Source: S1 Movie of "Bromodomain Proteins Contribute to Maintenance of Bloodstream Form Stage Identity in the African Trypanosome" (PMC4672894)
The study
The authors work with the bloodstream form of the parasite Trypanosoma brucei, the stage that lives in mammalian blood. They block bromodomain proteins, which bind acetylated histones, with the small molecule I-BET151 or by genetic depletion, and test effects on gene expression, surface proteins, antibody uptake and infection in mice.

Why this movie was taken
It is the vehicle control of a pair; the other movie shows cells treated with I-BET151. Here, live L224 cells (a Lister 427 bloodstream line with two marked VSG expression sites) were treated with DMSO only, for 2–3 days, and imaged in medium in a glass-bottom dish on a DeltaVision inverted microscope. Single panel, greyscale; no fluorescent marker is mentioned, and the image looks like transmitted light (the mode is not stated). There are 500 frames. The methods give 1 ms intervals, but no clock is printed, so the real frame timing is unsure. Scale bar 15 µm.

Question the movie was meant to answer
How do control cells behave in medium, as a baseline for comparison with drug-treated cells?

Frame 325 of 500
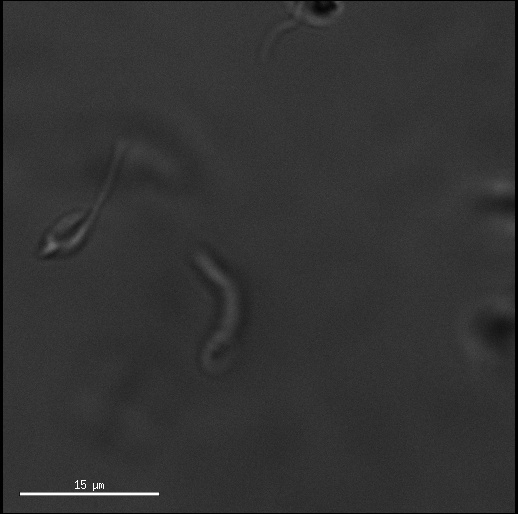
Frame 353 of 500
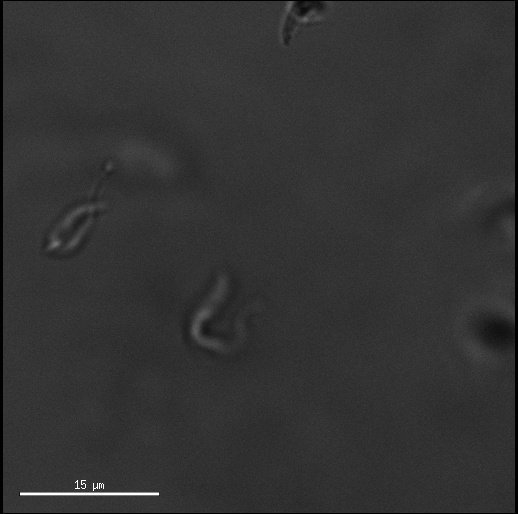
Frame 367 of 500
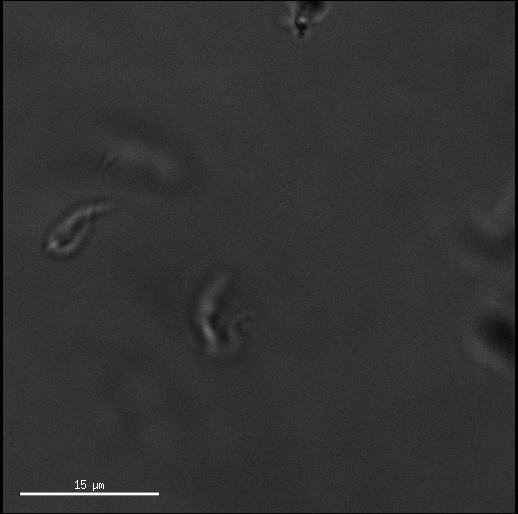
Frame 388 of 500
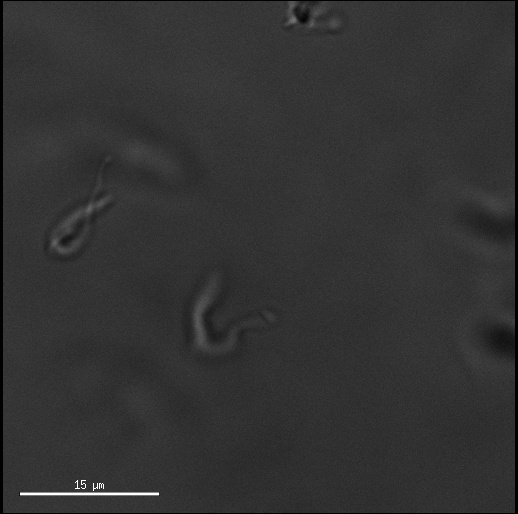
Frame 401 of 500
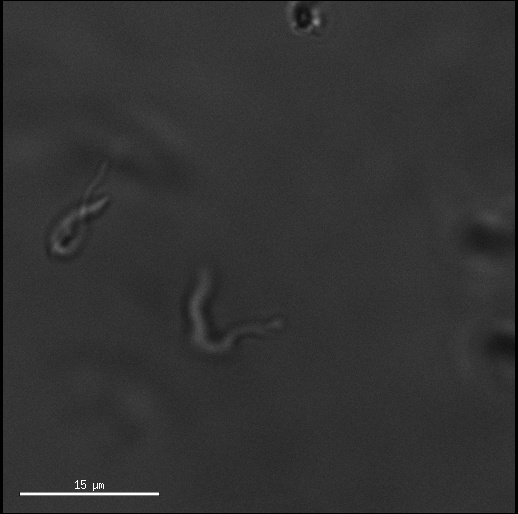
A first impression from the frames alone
The hairpin turn stays nearly fixed in the field while the body slides through it, thick end outgoing and thin end drawn in. Seen: between about frames 343 and 448 the turn stays within about 1-2 µm. The thick posterior arm extends a few micrometres away from it. The thin anterior arm shortens from beyond the crossing until only a ring, then a J, remains. The fold therefore crosses much of the body and the cell ends up pointing roughly the opposite way. The notes give about 8 to 13 µm over 63 frames, or roughly 0.08 µm per frame, several times slower than the central cell's ordinary bends and in the opposite direction. Inference: this looks like posterior-first threading around a stationary turn, a different mode from a travelling beat bend. Base-to-tip beating, elastic unfolding around a contact point, or tilt could all produce it.

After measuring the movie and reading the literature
A parasite reverses by sliding through its hairpin
One untreated sleeping-sickness parasite folded into a hairpin, drew its thick end and then its thin flagellar end round a bend that stayed almost still in the field, and ended up pointing roughly the opposite way.

One event, in one of three usable cells: the neighbour really does turn round through a hairpin. The cause is untested, because nothing marks the flagellum and there is one focal plane.

Early on, the thick posterior end points down-left and the flagellum leads upward out of focus. A bend about 6 µm from the posterior tip is present by frame ~84 and becomes an edge-on hook by ~155. From 300 to 325 it rotates into the image plane, so that growth is partly projection. From 335 to 450 the turn stays within about 1.2 x 1.0 µm while the posterior arm grows from 7.5 to 11.4 µm and the visible anterior arm falls from 14.0 to 3.4 µm. These changes do not balance, so overlap and defocus exaggerate the loss. The limb beside the turn also thins, with a small rebound at 450-455. Loop, ring, J and straight flagellum follow without a break, so the lower end belongs to the same cell. After 450 the turn itself moves as the ring opens. The axis has changed by about 174 degrees, from hand-picked ends.

'Stationary turn' and 'travelling bend' are the same geometry in two frames of reference. In the cell's own frame the fold travels base-to-tip. Ordinary bends here run tip-to-base: 0.15-0.17 µm/frame in this cell every 35 frames, 0.11-0.27 in the central cell. The fold goes the other way at 0.02-0.045. A row-lag test that recovers the central cell's known direction gave weak base-to-tip motion on the folded cell's anterior arm at 345-405, and no consistent answer at 405-432.

Base-to-tip beats, hook-like folding and tumbling are known in this organism and stage; locked body bends accompany tumbling in insect forms; a fish trypanosome inverts by a whip-like turn. The event fits that family. What I did not find, in the passages read, is one hairpin staying nearly fixed while most of the cell passes through it.

Passive unfolding remains a serious rival: a stiff posterior could straighten and pull the thin end through. Adhesion of a single body point does not fit, since different parts occupy the turn; sliding contact does.

The treated movie's one well-resolved folded cell shows no such traverse, which says nothing about the drug. The source paper uses the movies only for reduced motility, and Fig 3 has no motion data. Verdict: the observation holds; 'a different mode' is only partly supported, and most likely this is an unusually clear example of known reversal behaviour.

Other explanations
1. Passive elastic unfolding, the stiff posterior straightening and pulling the flexible end round (about 20%). For: fold moves toward the more flexible end; beating of this cell seems weaker after ~200; late release is faster. Against: the bend stayed near the posterior for over 150 frames first; weak base-to-tip lags at 345-405. No force measured; may act together with the main explanation.
2. Contact with glass or an unseen object at the turn (about 7%, or contributing). For: nearly fixed turn. Against: different body parts occupy the turn, so adhesion of one body point does not fit; no object seen. Sliding contact is not excluded.
3. Tilt through focus without sliding (about 2% as the whole account). It clearly contributes: arm changes do not balance (+3.9 against -10.6 µm), 300-325 is partly rotation, and tip visibility at 345-375 changes with focus. It does not explain the posterior tip displacement, thinning, ring-to-J release and opposite orientation together.
4. A second cell or second flagellum supplies the lower end (about 1%): rejected by continuity; the blurred object above is probably another cell.
5. Splice, drift or repeated frames: no sign, and neighbouring cells move independently.

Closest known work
Nearest: PMC3499580 (Heddergott 2012; passages opened), same organism and stage. Base-to-tip beats cause tumbling, reorientation and backward movement, with higher amplitude letting the flagellum 'fold back against itself, producing a hook-like waveform'. Left as new in the passages read: one hairpin that stays near one place in the field while most of the cell passes through it and the cell ends reversed.
PMC6737910 (2019; opened): tumbling procyclic cells show reversed distal beating while the proximal flagellum locks a ~90 degree bend for ~100 ms. Same: long-lived body bend with reorientation. Differs: bend stays locked to the body; insect stage.
PMC6759355 (2019; opened): T. carassii in zebrafish inverts direction by a 'whip-like' flagellar swing with 180 degree rotation of the flexible body. Same outcome; different species, setting and described geometry. Videos not viewable here.
PMC4288712 (2015; opened): counter-propagating waves and tumbling, simulated and annotated.
PMC4752354 (2016; opened): base-to-tip beats and reorientation in several species.
PMC3116898 (2011; opened): tumblers are more bent.
PMC12136433 (2025; opened): model; no folding in passages returned.
PMC4541324 (abstract only): self-bending somersault of Paramecium.

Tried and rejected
Rim-to-rim width was capped by its window (~1.3 µm throughout); replaced by half-maximum width, which is itself not monotonic (0.63 µm at 450-455). Shear-stack wave speed failed on plainly visible streaks; replaced by ridge following. Automatic apex detection jumped at 355-360, 430 and after 445. Whole-region autocorrelation gave no clear beat period; the left cell's bend position did. Fixed-path kymographs showed the loop shrinking after ~390 but no texture that could be followed sliding along a limb, so sliding is inferred from arms, thickness and continuity. Row-lag direction test: control recovered, 345-405 weakly base-to-tip, 405-432 inconsistent, 130-300 weakly tip-to-base. Traces use hand-placed waypoints and shortcut in frame 430; the visible anterior tip is not always the true tip. Motion ratio between S1 and S2 was not used, as contrast differs.

